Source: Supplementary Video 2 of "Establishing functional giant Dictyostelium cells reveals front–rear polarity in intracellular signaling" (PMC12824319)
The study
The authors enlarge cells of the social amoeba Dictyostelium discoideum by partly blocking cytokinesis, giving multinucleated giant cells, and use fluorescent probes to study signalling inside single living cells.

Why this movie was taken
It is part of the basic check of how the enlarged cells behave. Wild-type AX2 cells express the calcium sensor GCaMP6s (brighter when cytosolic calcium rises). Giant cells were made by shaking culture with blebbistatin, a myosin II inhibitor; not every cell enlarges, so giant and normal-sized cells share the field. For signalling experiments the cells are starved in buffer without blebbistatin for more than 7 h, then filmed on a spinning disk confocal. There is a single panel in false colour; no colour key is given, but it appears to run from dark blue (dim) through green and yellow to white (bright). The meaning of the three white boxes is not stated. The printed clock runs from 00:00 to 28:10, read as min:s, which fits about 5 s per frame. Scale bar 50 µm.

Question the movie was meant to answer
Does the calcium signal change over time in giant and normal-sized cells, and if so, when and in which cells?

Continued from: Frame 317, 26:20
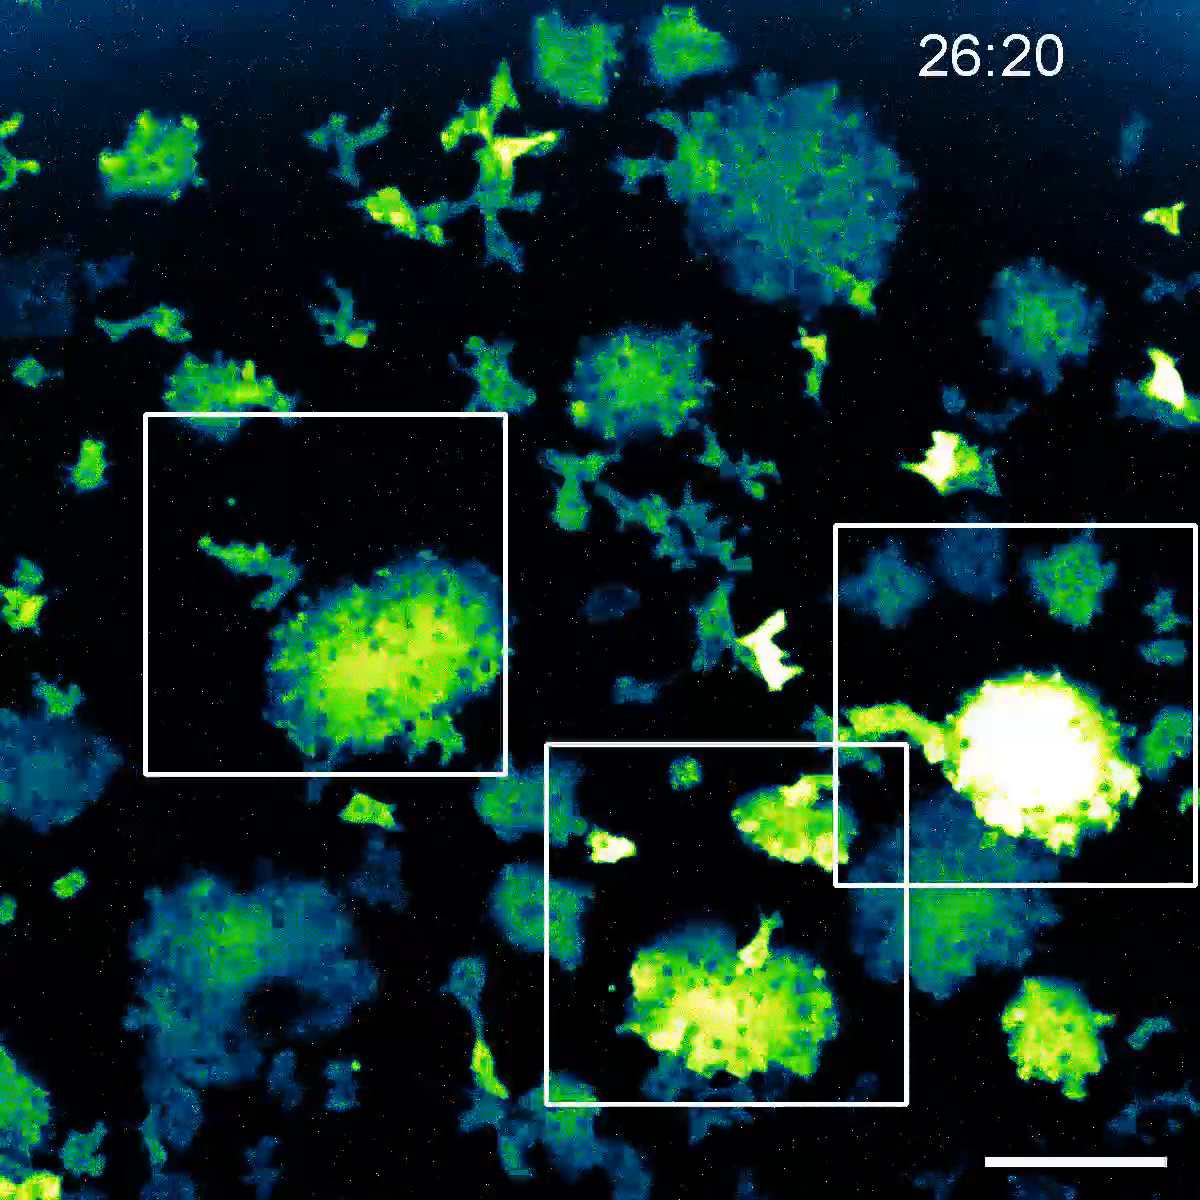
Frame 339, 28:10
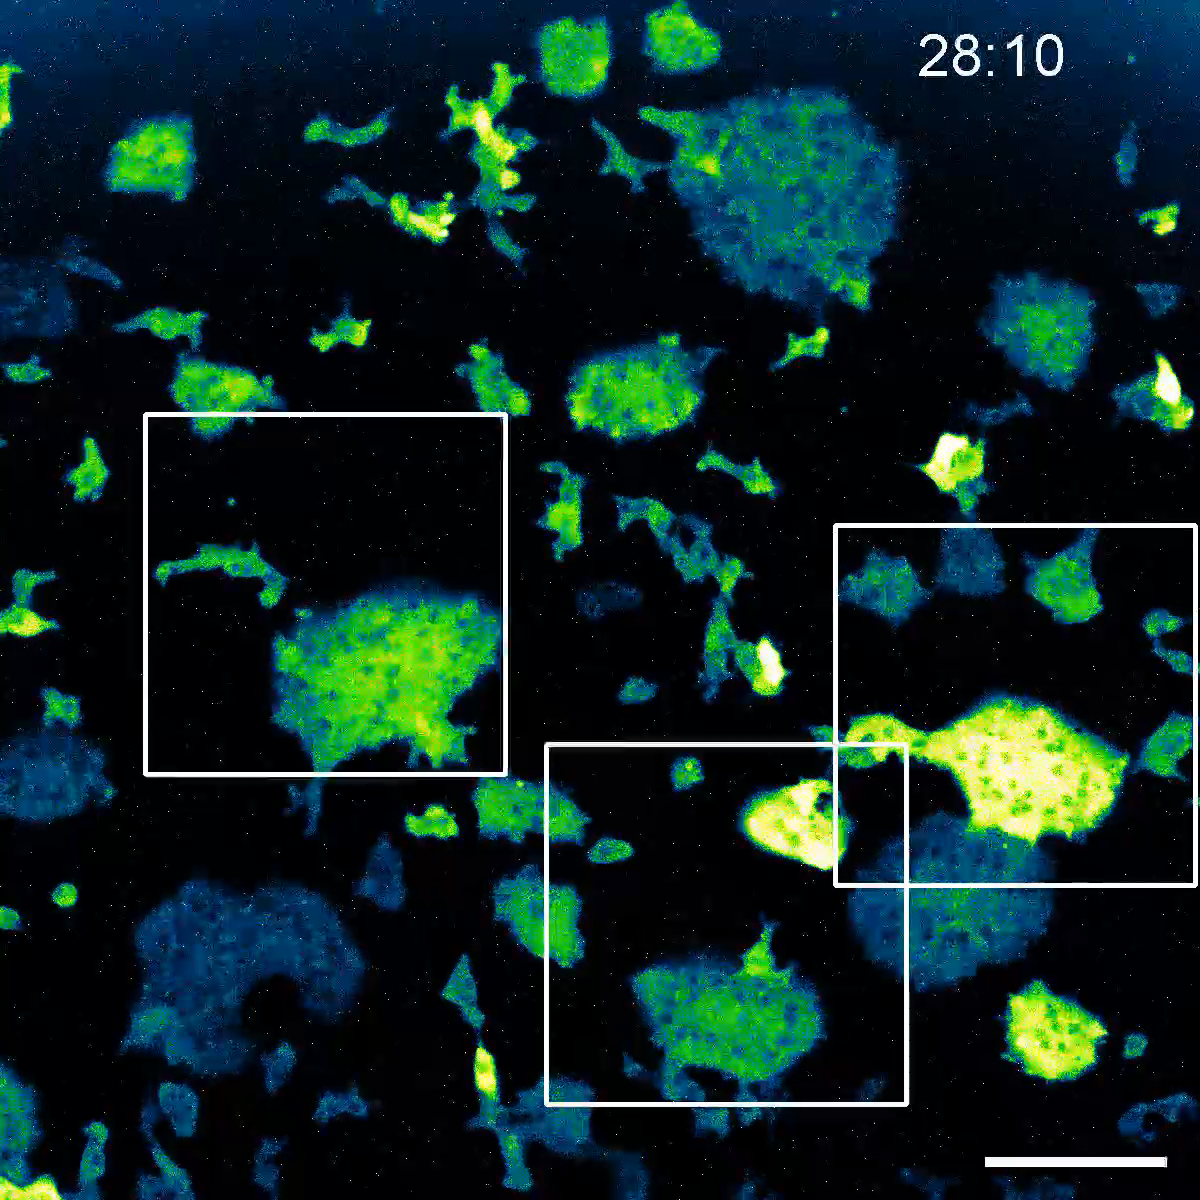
The giants complete their fourth calcium burst in the earlier bottom-to-top order. The left-box giant brightens strongly to a peak at 26:25–26:30, near saturation at its centre, and has cleared by 26:45. The right-box giant stays saturated until 26:30. The top giant peaks at 26:35, more weakly than in any earlier burst, and is dim again by 26:55. The dim giant touching the right-box one rises faintly once more at 26:40–26:45, again the last responder. By then the lower-box and lower-left giants have cleared their calcium. A relayed cAMP wave probably explains this sequence and its recurrence about every 8 min 15 s, although cAMP itself is not seen.

The lower-box and left-box giants again fall below their pre-burst level; the lower-box giant recovers gradually by 28:10, supporting temporary over-clearance, while the left-box giant has barely begun. The right-box giant rebrightens as its margin draws inward, leaving calcium and thickening unresolved. The small cell in the lower box clears with the burst, but mid-sized neighbours brighten later, at 27:50 and 28:10, apparently on their own timing.

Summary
Starved Dictyostelium amoebae keep cytosolic calcium low with pumps, and entry or store release raises it briefly. In this movie GCaMP6s reports such transients in both size classes, but only the giants keep a clear common rhythm. They fire in four bursts, at 01:20–02:10, 09:30–10:25, 17:50–18:25 and 26:10–26:45, with onsets about 8 min 15 s apart. In each burst the order is nearly the same: bottom-edge, lower-box, lower-left, right-box, left-box, top, and last the dim giant touching the right-box one. Single rises last about 7–20 s at half height with little change in outline; the left- and right-box giants sometimes fire twice, about 25 s apart. Leaving out the late dim giant, the front moves up the field at about 520–640 µm/min. A relayed cAMP wave would probably explain the order and the rhythm, but cAMP is not seen. In the paper's cAMP movie (Supplementary Video 1), comparable waves cross the field about every 9 min at roughly 400–450 µm/min. Between bursts the giants drift slowly and occasionally rise alone, as the lower-box giant does at 06:20. Many smaller cells fire singly and irregularly. Neighbouring giants do not fire as a whole with them, although the right-box giant brightened locally beside an active neighbour at 03:20. Steady differences between cells may largely reflect probe amount or thickness.

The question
Yes, the calcium signal changes over time in both giant and normal-sized cells. The movie answers this clearly for giants: every followed giant responds in all four bursts, though the dim one is hardly above its baseline in the last. Compare 01:15 with 01:25, 01:50 and 02:25, and 09:25 with 09:45, 10:05 and 10:35. Normal-sized cells also flash, for example at 04:05, 11:35, 13:30 and 16:55. Isolated ones that could be followed did not flash more often during the bursts than between them; a few may join, and saturation, crowding and movement hide others. The movie does not show what triggers the transients.

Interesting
First, several giants fall below their pre-burst level after each burst and recover together over about one and a half to two minutes, as from 10:30 to 12:00. Pumps may briefly over-clear calcium, or entry may shut down; the repetition across cells makes the dip fairly secure, its cause less so. A calcium-insensitive reference probe would exclude thinning, and pump inhibitors would test the mechanism.

Second, normal-sized cells seem not to follow the giants' calcium rhythm, although in the cAMP movie small and large cells both respond as the waves pass. Small cells may receive the wave yet rarely turn it into a visible calcium rise, while their irregular flashes, sometimes repeated after 25–70 s, may arise from their own movement or touch. I am moderately unsure, since few small cells could be tracked. Imaging calcium and cAMP in the same cells, and perfusing to wash away secreted cAMP, would separate the two.

Third, the responses shrink with each burst in the top, lower-left and dim giants, while the right-box giant still saturates. Adaptation, a weakening wave, emptier stores or light exposure could cause this; varying the exposure and adding uniform cAMP pulses would distinguish them. The lower-left giant also becomes notched and then horseshoe-shaped by 28:10, yet still joins the fourth burst weakly. Local retraction or delayed division could explain its shape, which is only a guess.

